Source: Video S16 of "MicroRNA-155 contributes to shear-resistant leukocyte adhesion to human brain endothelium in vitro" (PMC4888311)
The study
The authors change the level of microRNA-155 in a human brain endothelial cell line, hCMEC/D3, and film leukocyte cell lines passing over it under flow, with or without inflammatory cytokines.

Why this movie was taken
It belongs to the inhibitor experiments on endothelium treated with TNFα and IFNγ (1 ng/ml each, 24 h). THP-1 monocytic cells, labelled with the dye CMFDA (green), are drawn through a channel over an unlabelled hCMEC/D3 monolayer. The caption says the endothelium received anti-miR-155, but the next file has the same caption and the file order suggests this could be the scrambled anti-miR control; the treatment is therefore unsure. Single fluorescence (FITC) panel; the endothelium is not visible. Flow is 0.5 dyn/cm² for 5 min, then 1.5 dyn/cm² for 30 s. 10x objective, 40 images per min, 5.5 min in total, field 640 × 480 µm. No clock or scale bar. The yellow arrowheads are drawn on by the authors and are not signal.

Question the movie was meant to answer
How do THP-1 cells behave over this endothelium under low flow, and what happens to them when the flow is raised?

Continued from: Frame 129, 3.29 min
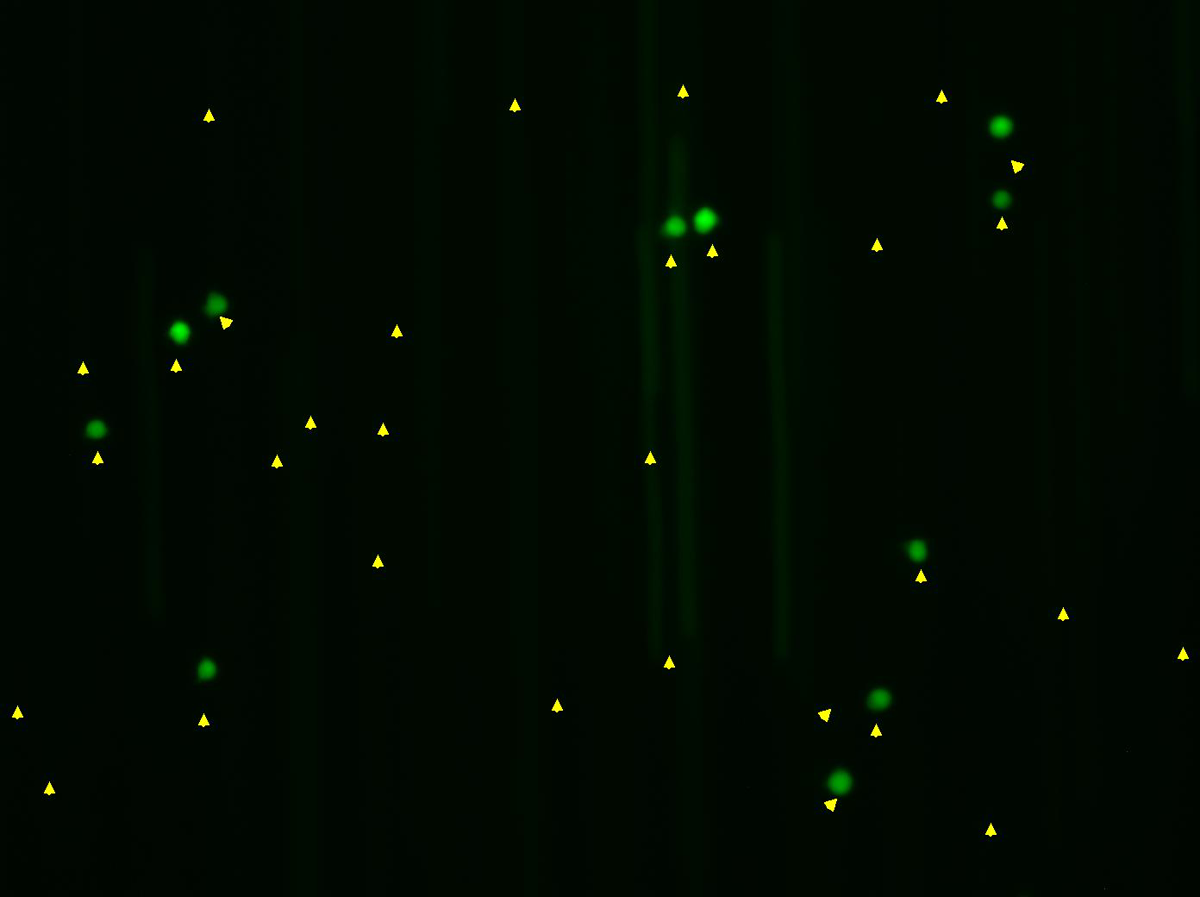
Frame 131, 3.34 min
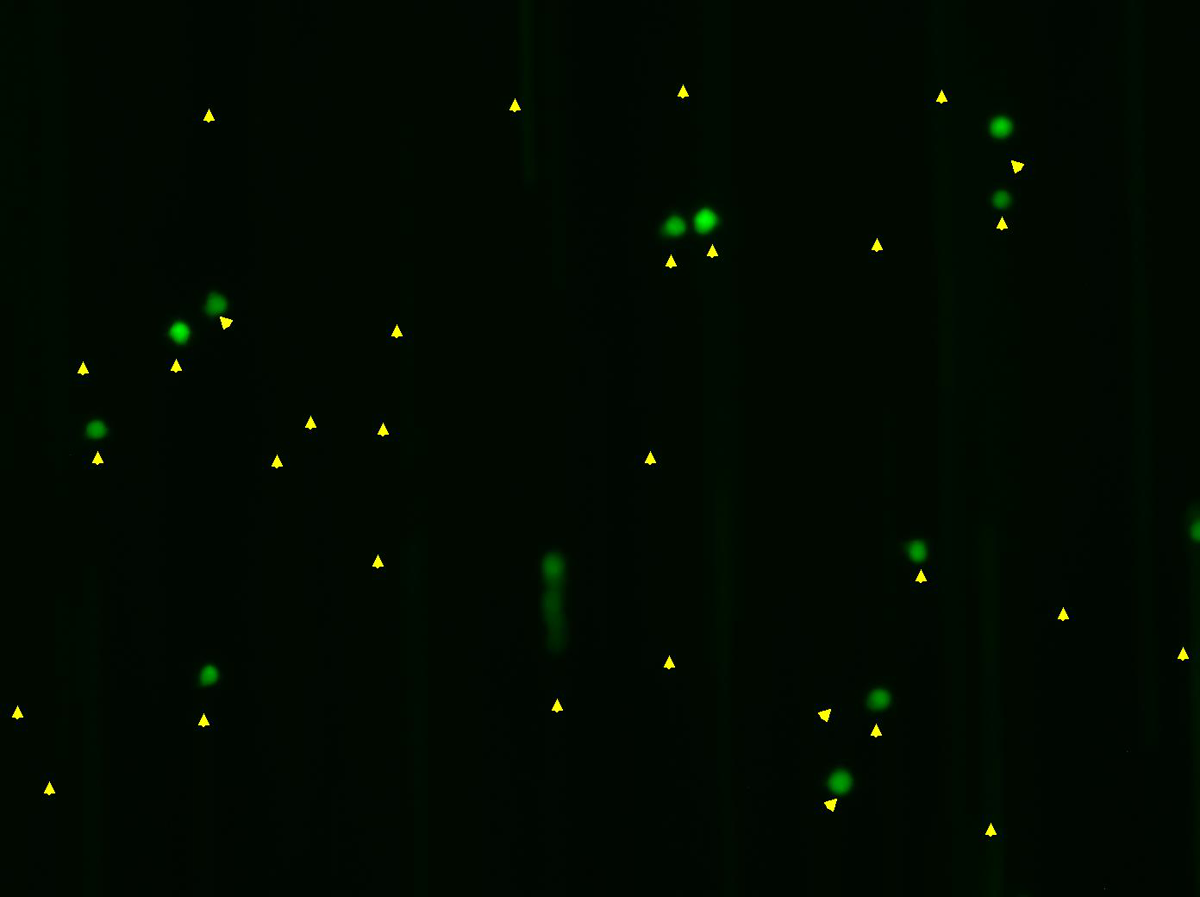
The inflamed endothelium is bringing further THP-1 cells under control at low flow, and none of the eleven already held lets go. The eleventh brakes progressively: it slips 2 to 3 µm in the first 1.5 s and only about 1 µm in the next. It is probably passing from rolling or slipping towards arrest as integrin bonds accumulate.

A twelfth cell, cut by the field edge, appears at 3.32 min and barely moves by 3.34 min, so it is at least briefly held.

Mid-field, another monocyte leaves a smear of about 55 µm, far shorter than a free cell's trail. The smear is brightest at its upstream end, with a weaker swelling partway down. This suggests that the cell paused, broke free and hesitated again within one exposure, as expected when few bonds form and fail. It is engaged but not captured. The other ten cells remain essentially still, so these movements are individual adhesion events rather than a stage shift or rise in flow.

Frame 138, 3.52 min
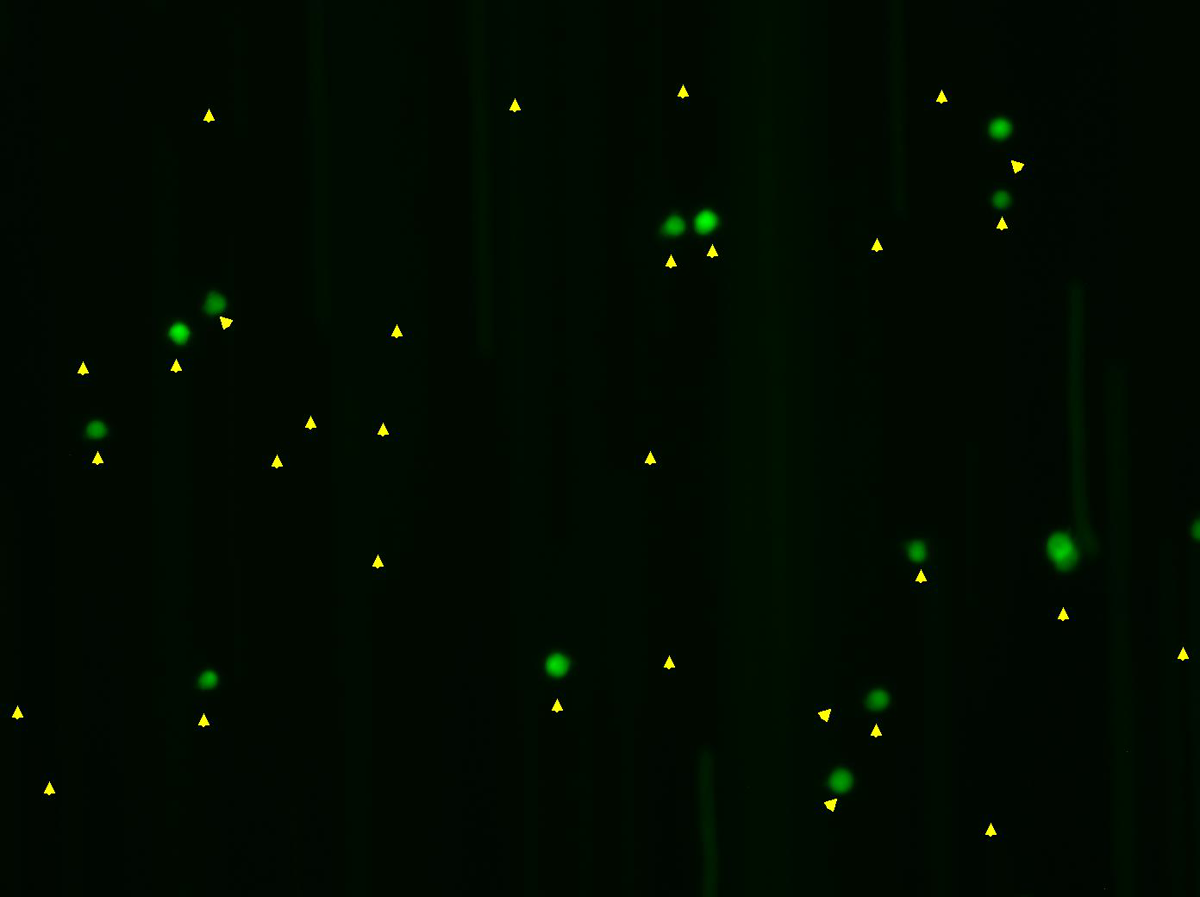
The inflamed endothelium turns one hesitant contact into an arrest. The THP-1 cell that was smearing mid-field at 3.34 min is compact by 3.37 min, about 6 µm past the smear's downstream end, and then creeps only 1 to 2 µm in 9 s. "Not captured" therefore held for less than 2 s; its repeated brief bonds probably bought time for integrin activation. It is the thirteenth held cell, and none of the other twelve lets go. The low-shear hold still yields a little: one cell creeps 2 to 3 µm while its neighbours stay put.

A fourteenth cell, absent at 3.50 min, is now compact with a two-lobed outline. Movement during the exposure or two touching cells could produce this, so arrest is untested. A faint trail curves round its flank and may be another cell deflecting past it.

At the fifth-and-tenth pair, passing trails bend around or between the bound cells at 3.44 and 3.50 min without adding a cell. This suggests near-wall collisions, so bound monocytes can deflect followers without catching them.

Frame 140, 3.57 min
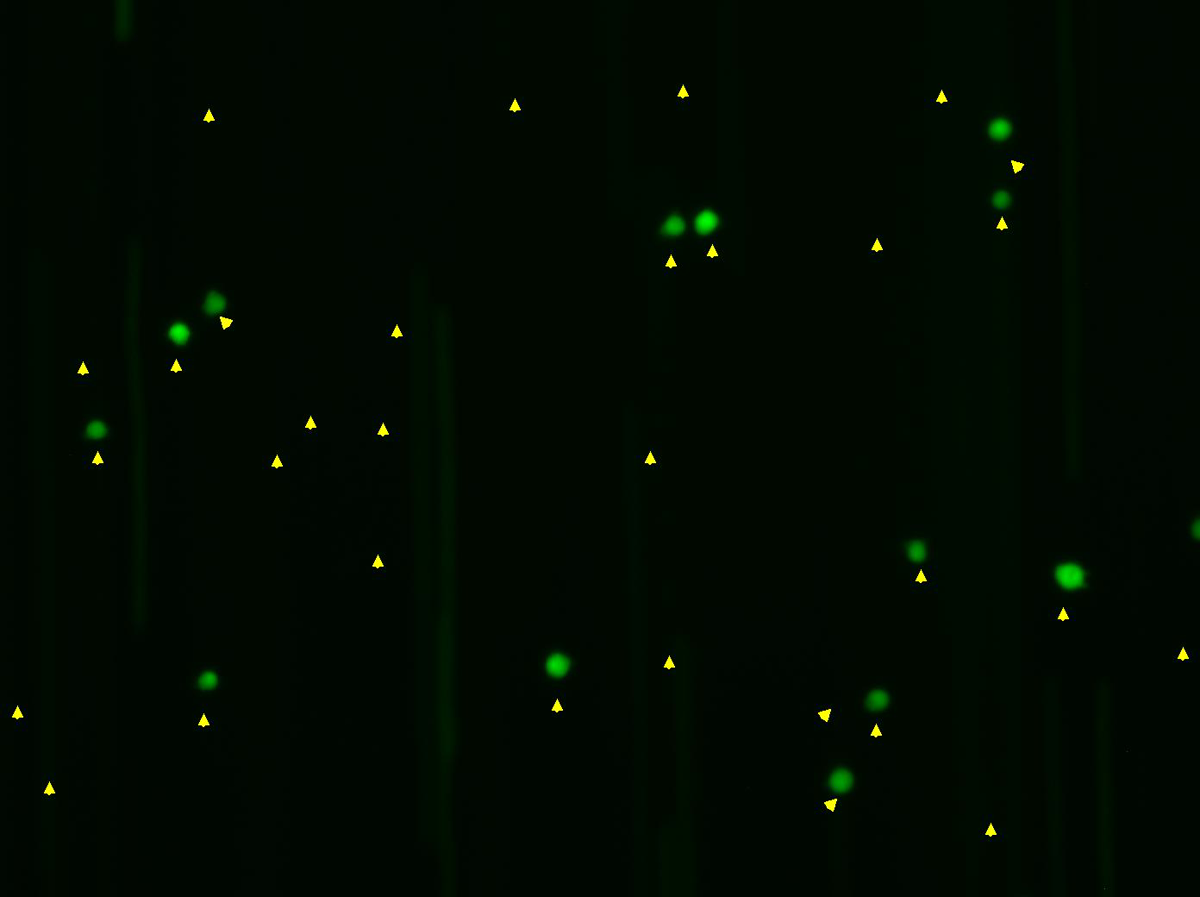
The fourteenth THP-1 cell slips on the inflamed endothelium and catches itself again. It moves about 15 µm, mostly downstream and slightly sideways, within 1.5 s, then stays within about 1 µm over the next 1.5 s. At roughly 10 µm/s on average, this is much slower than free passage, so its first bonds probably failed and new ones formed within seconds. The hold has only just been made and is barely tested.

The earlier two-lobed outline has become one compact, bright body, which favours a cell shifting during the exposure over two separate neighbours, though closely overlapping cells are not excluded. A small point on its flank might be a membrane projection or part of a second cell. The trail that curved past it could mark a collision that loosened it, but the sideways shift goes toward that trail, so a simple push away is unlikely.

The other thirteen stay put, and free cells keep streaming by without a new capture.

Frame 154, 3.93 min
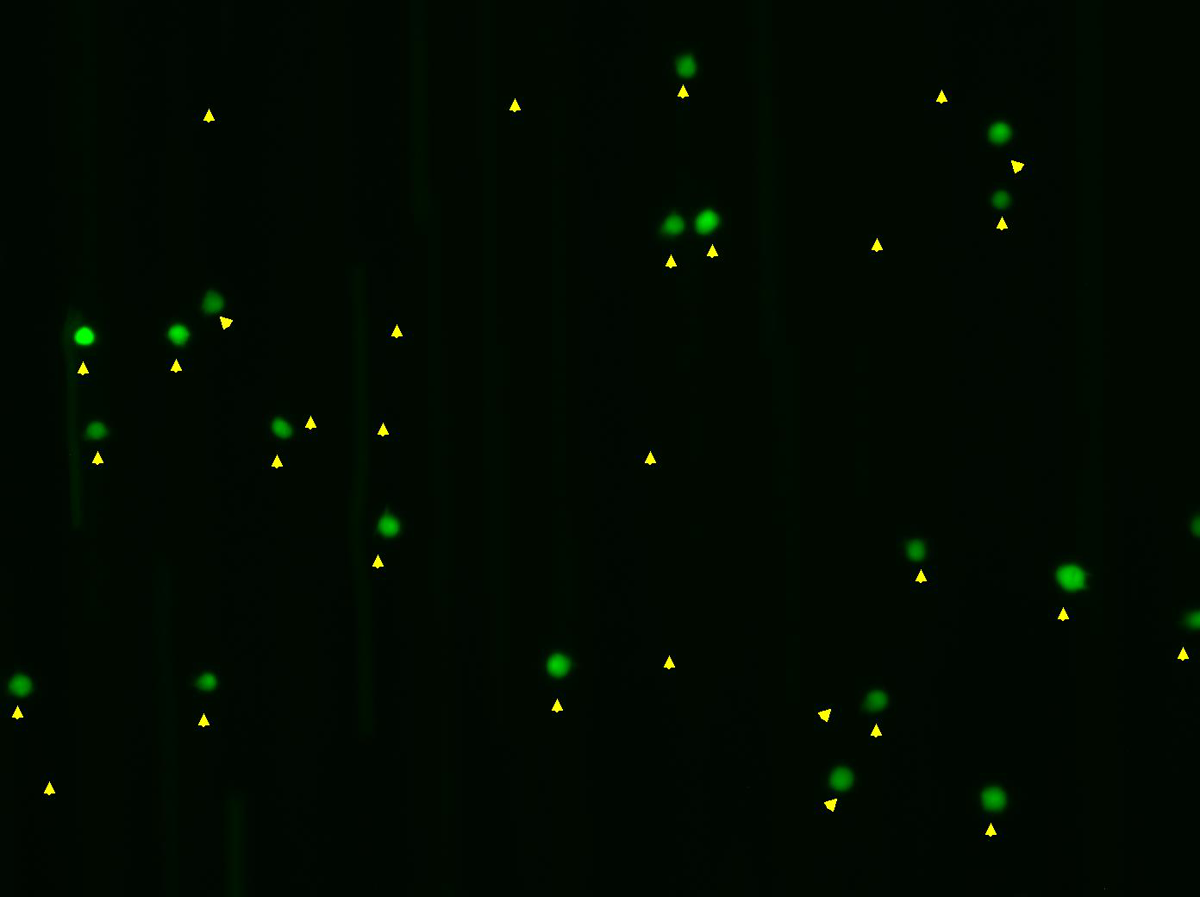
The inflamed endothelium captures seven more THP-1 cells in 22 s and loses none of the fourteen it held, so 21 are now on it. Four joined over the preceding 23 s; with frequent passing trails, the increase probably reflects delivery or chance rather than newly made adhesion molecules.

Five of the seven hold for at least 14 s, but they settle differently. One, elongated across the flow at 3.62 min, pivots and moves about 4 µm, mostly within 1.5 s, then nearly stops, as if turning about a few anchoring bonds. Another slips about 13 µm in two steps between 3.73 and 3.80 min, the larger at roughly 5 µm/s, then holds, consistent with brief rolling before integrins take the load.

The last two appear only at 3.91 and 3.93 min and are untested. The later one has a small upstream point, perhaps a membrane tether or motion during exposure. A trail skirts the other, probably a second cell passing or colliding.

The fourteenth cell's renewed hold now proves durable at low shear. All the bound cells remain compact, without clear spreading or crawling.

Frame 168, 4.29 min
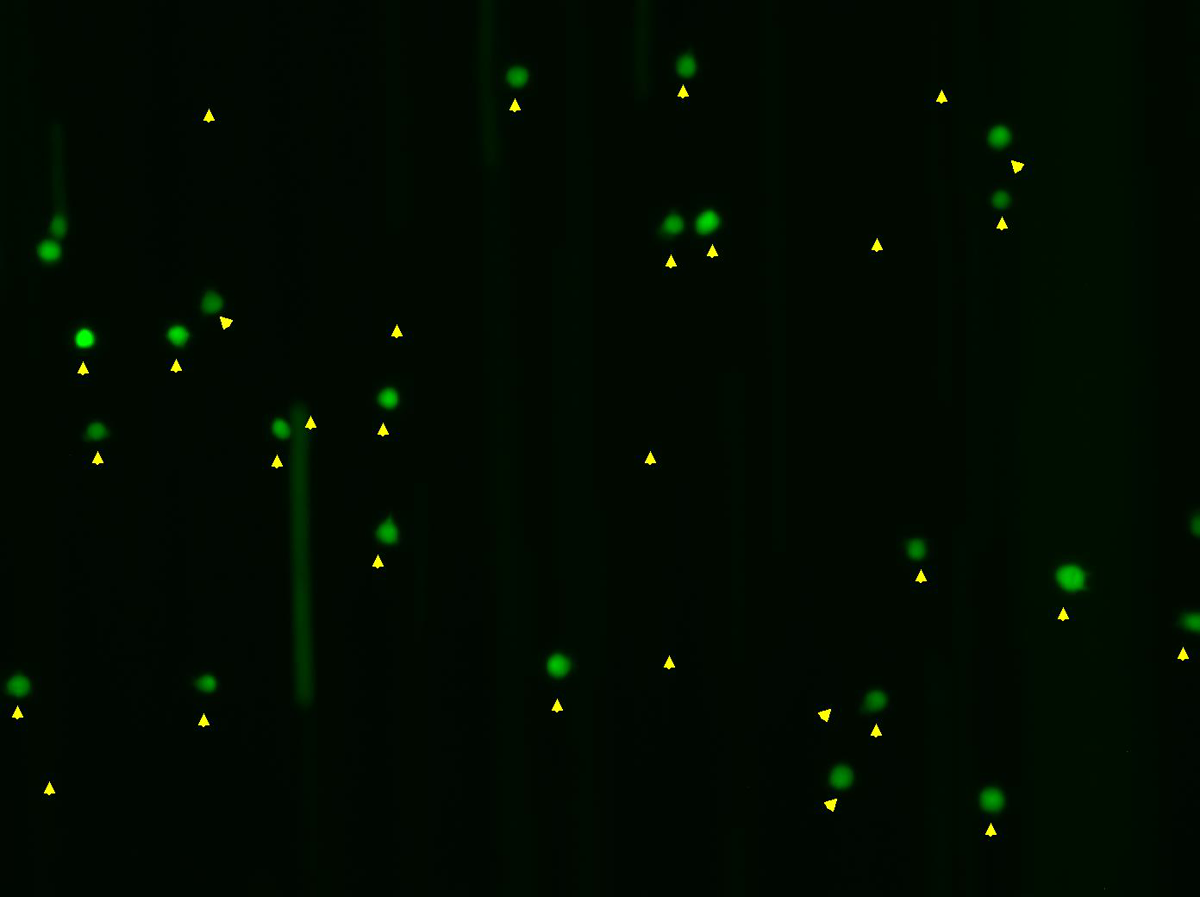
The inflamed endothelium keeps all 21 bound THP-1 cells and firmly gains two more. One appears by 3.98 min and creeps 2 to 3 µm; the other ends a trail at 4.01 min, slides about 5 µm in 1.5 s and about 3 µm more, then holds.

Both untested cells from 3.93 min also hold. The one with the upstream point slips about 3 to 4 µm by 3.98 min and nearly stops, keeping its point. That persistence argues against motion during exposure and suggests membrane pulled out from a trailing anchor; in other work, THP-1 cells pull such tethers from VLA-4 bonds on VCAM-1, and these prolong adhesion under load (PMC3656870). The other withstands a probable collision: at 4.16 min a monocyte leaves a short trail bulging around its flank, yet the bound cell barely shifts and the visitor is not retained. Its bonds therefore resist more than steady drag.

At 4.29 min two further cells lie about 15 µm apart. One probably made the slowing smear seen just upstream at 4.24 min; the second's trail ends right behind it. Braking against a bound monocyte is plausible here, but neither arrest is tested, and no arrowhead marks the pair, so they may not stay.

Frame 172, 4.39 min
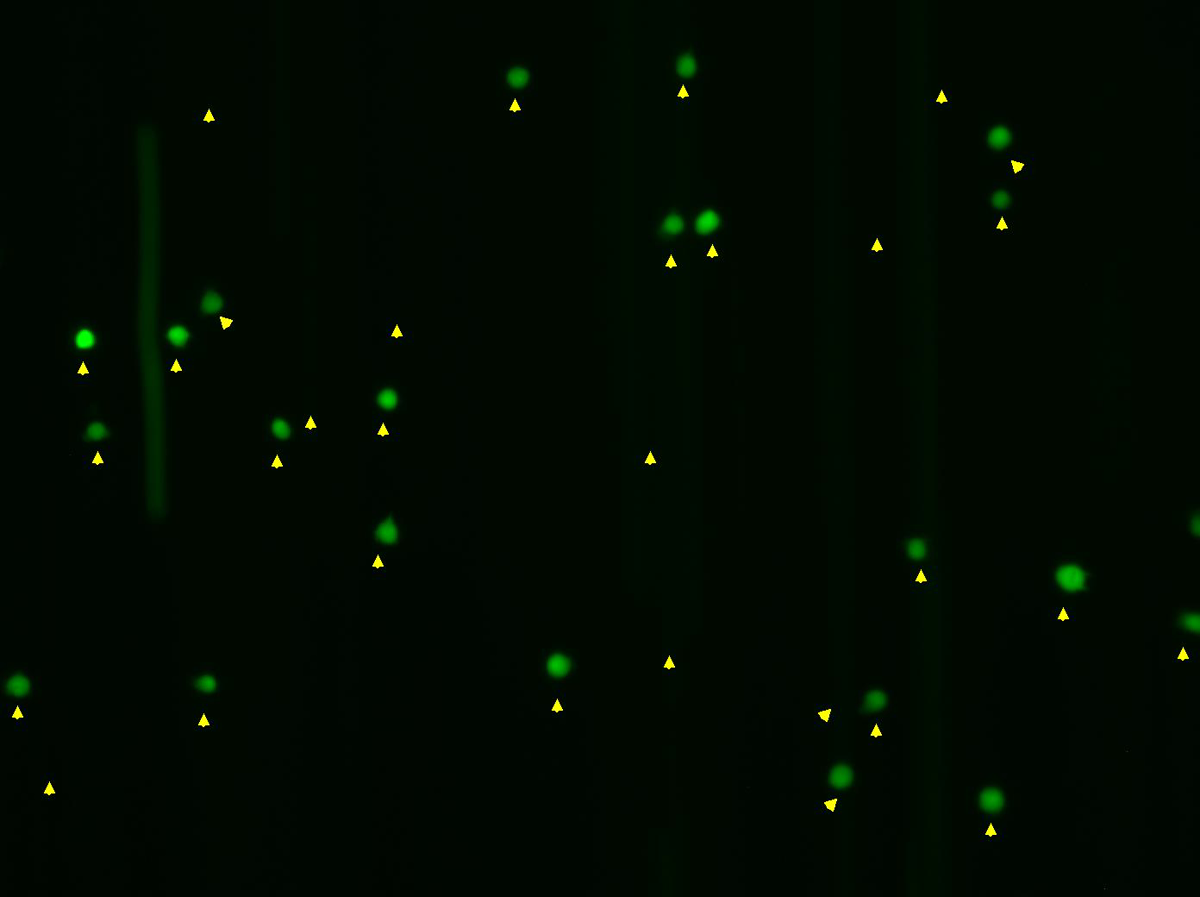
The inflamed endothelium loses both monocytes of the untested pair, while its 23 firmly held THP-1 cells stay put. The two are present at 4.29 min and gone by 4.32 min, so they had braked without forming a durable hold. Their near-simultaneous departure suggests that the follower struck the first cell and broke its few young bonds, or that the two were stuck together and left as a unit. Independent failures are also possible. A cell-wide trail downstream, near their line of travel, could be one of them leaving. Contact with another monocyte may therefore slow a cell without securing it.

A rise in flow is unlikely, since no established cell lets go or slips measurably. At 4.34 min a faint trail ends against or passes over a bound cell, which does not shift. At 4.39 min a free monocyte passes between bound cells, leaving a gently bent trail about 210 µm long, without braking. Delivery continues, but no new cell is captured in these 6 s.

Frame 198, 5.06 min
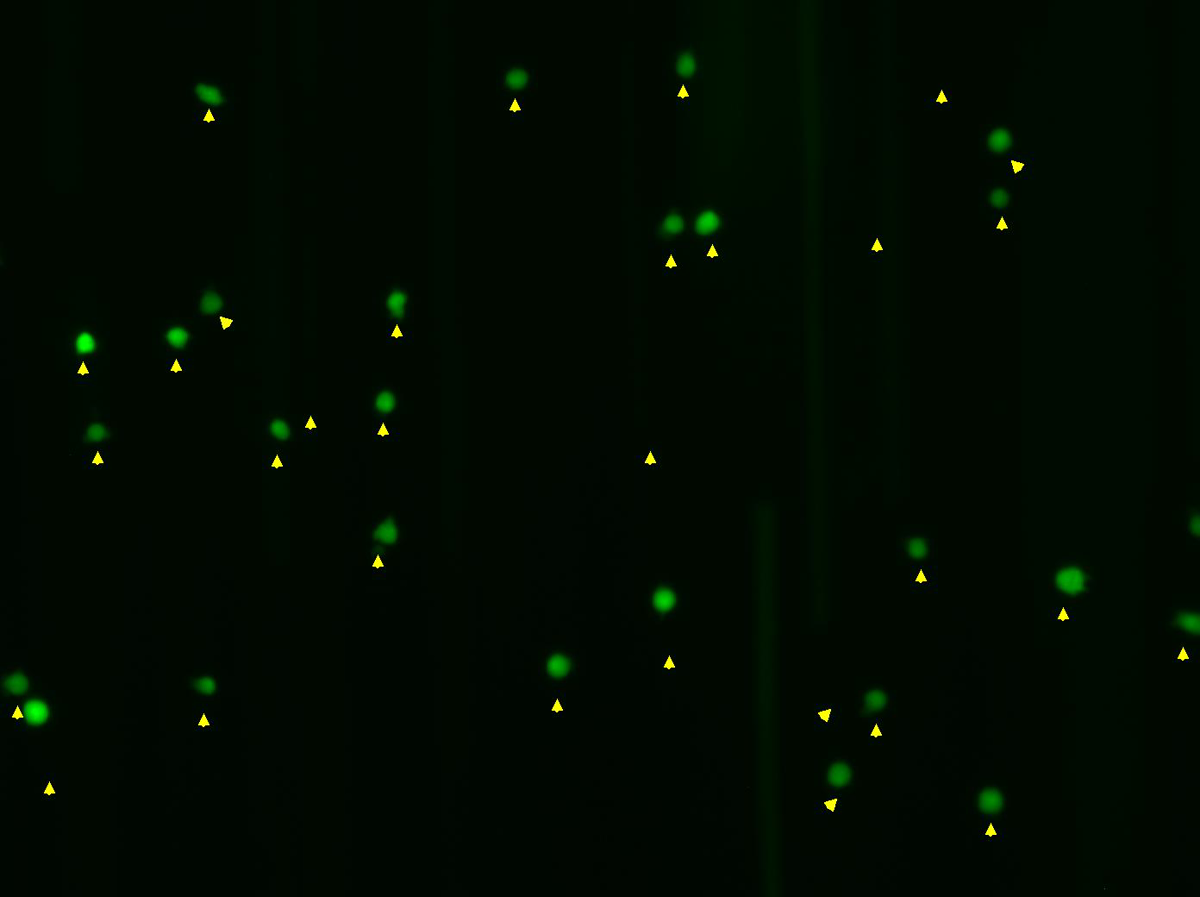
The inflamed endothelium gains four THP-1 cells and keeps all 23 it already held, making 27 as the planned rise in flow arrives. Three of the four slide before they hold. The first brakes at 4.63 min as a cell stretched obliquely to the flow, moves about 17 µm in the next 1.5 s, then stays nearly still for over 20 s, so its hold is durable at low shear. A second, with a downstream lobe, appears at 4.91 min, turns slightly and barely moves. A third leaves a two-part smear at 4.93 min, lies about 27 µm farther on by 4.96 min, and then creeps about 4 µm, probably while integrin bonds build up.

The fourth is a bright cell just downstream of a bound monocyte, where a trail had ended in a faint spot at 4.96 min. If it is the same cell, it was slowed by that contact, then caught about 26 to 28 µm farther on; its arrest is untested. Such jumps, longer than a cell diameter, suggest that first bonds often fail and a second set catches the cell.

Established cells creep only 1 to 2 µm. The 1.5 dyn/cm² step should begin near 5 min, but trail lengths do not clearly show it yet, so this retention is not evidence of resistance to higher shear.

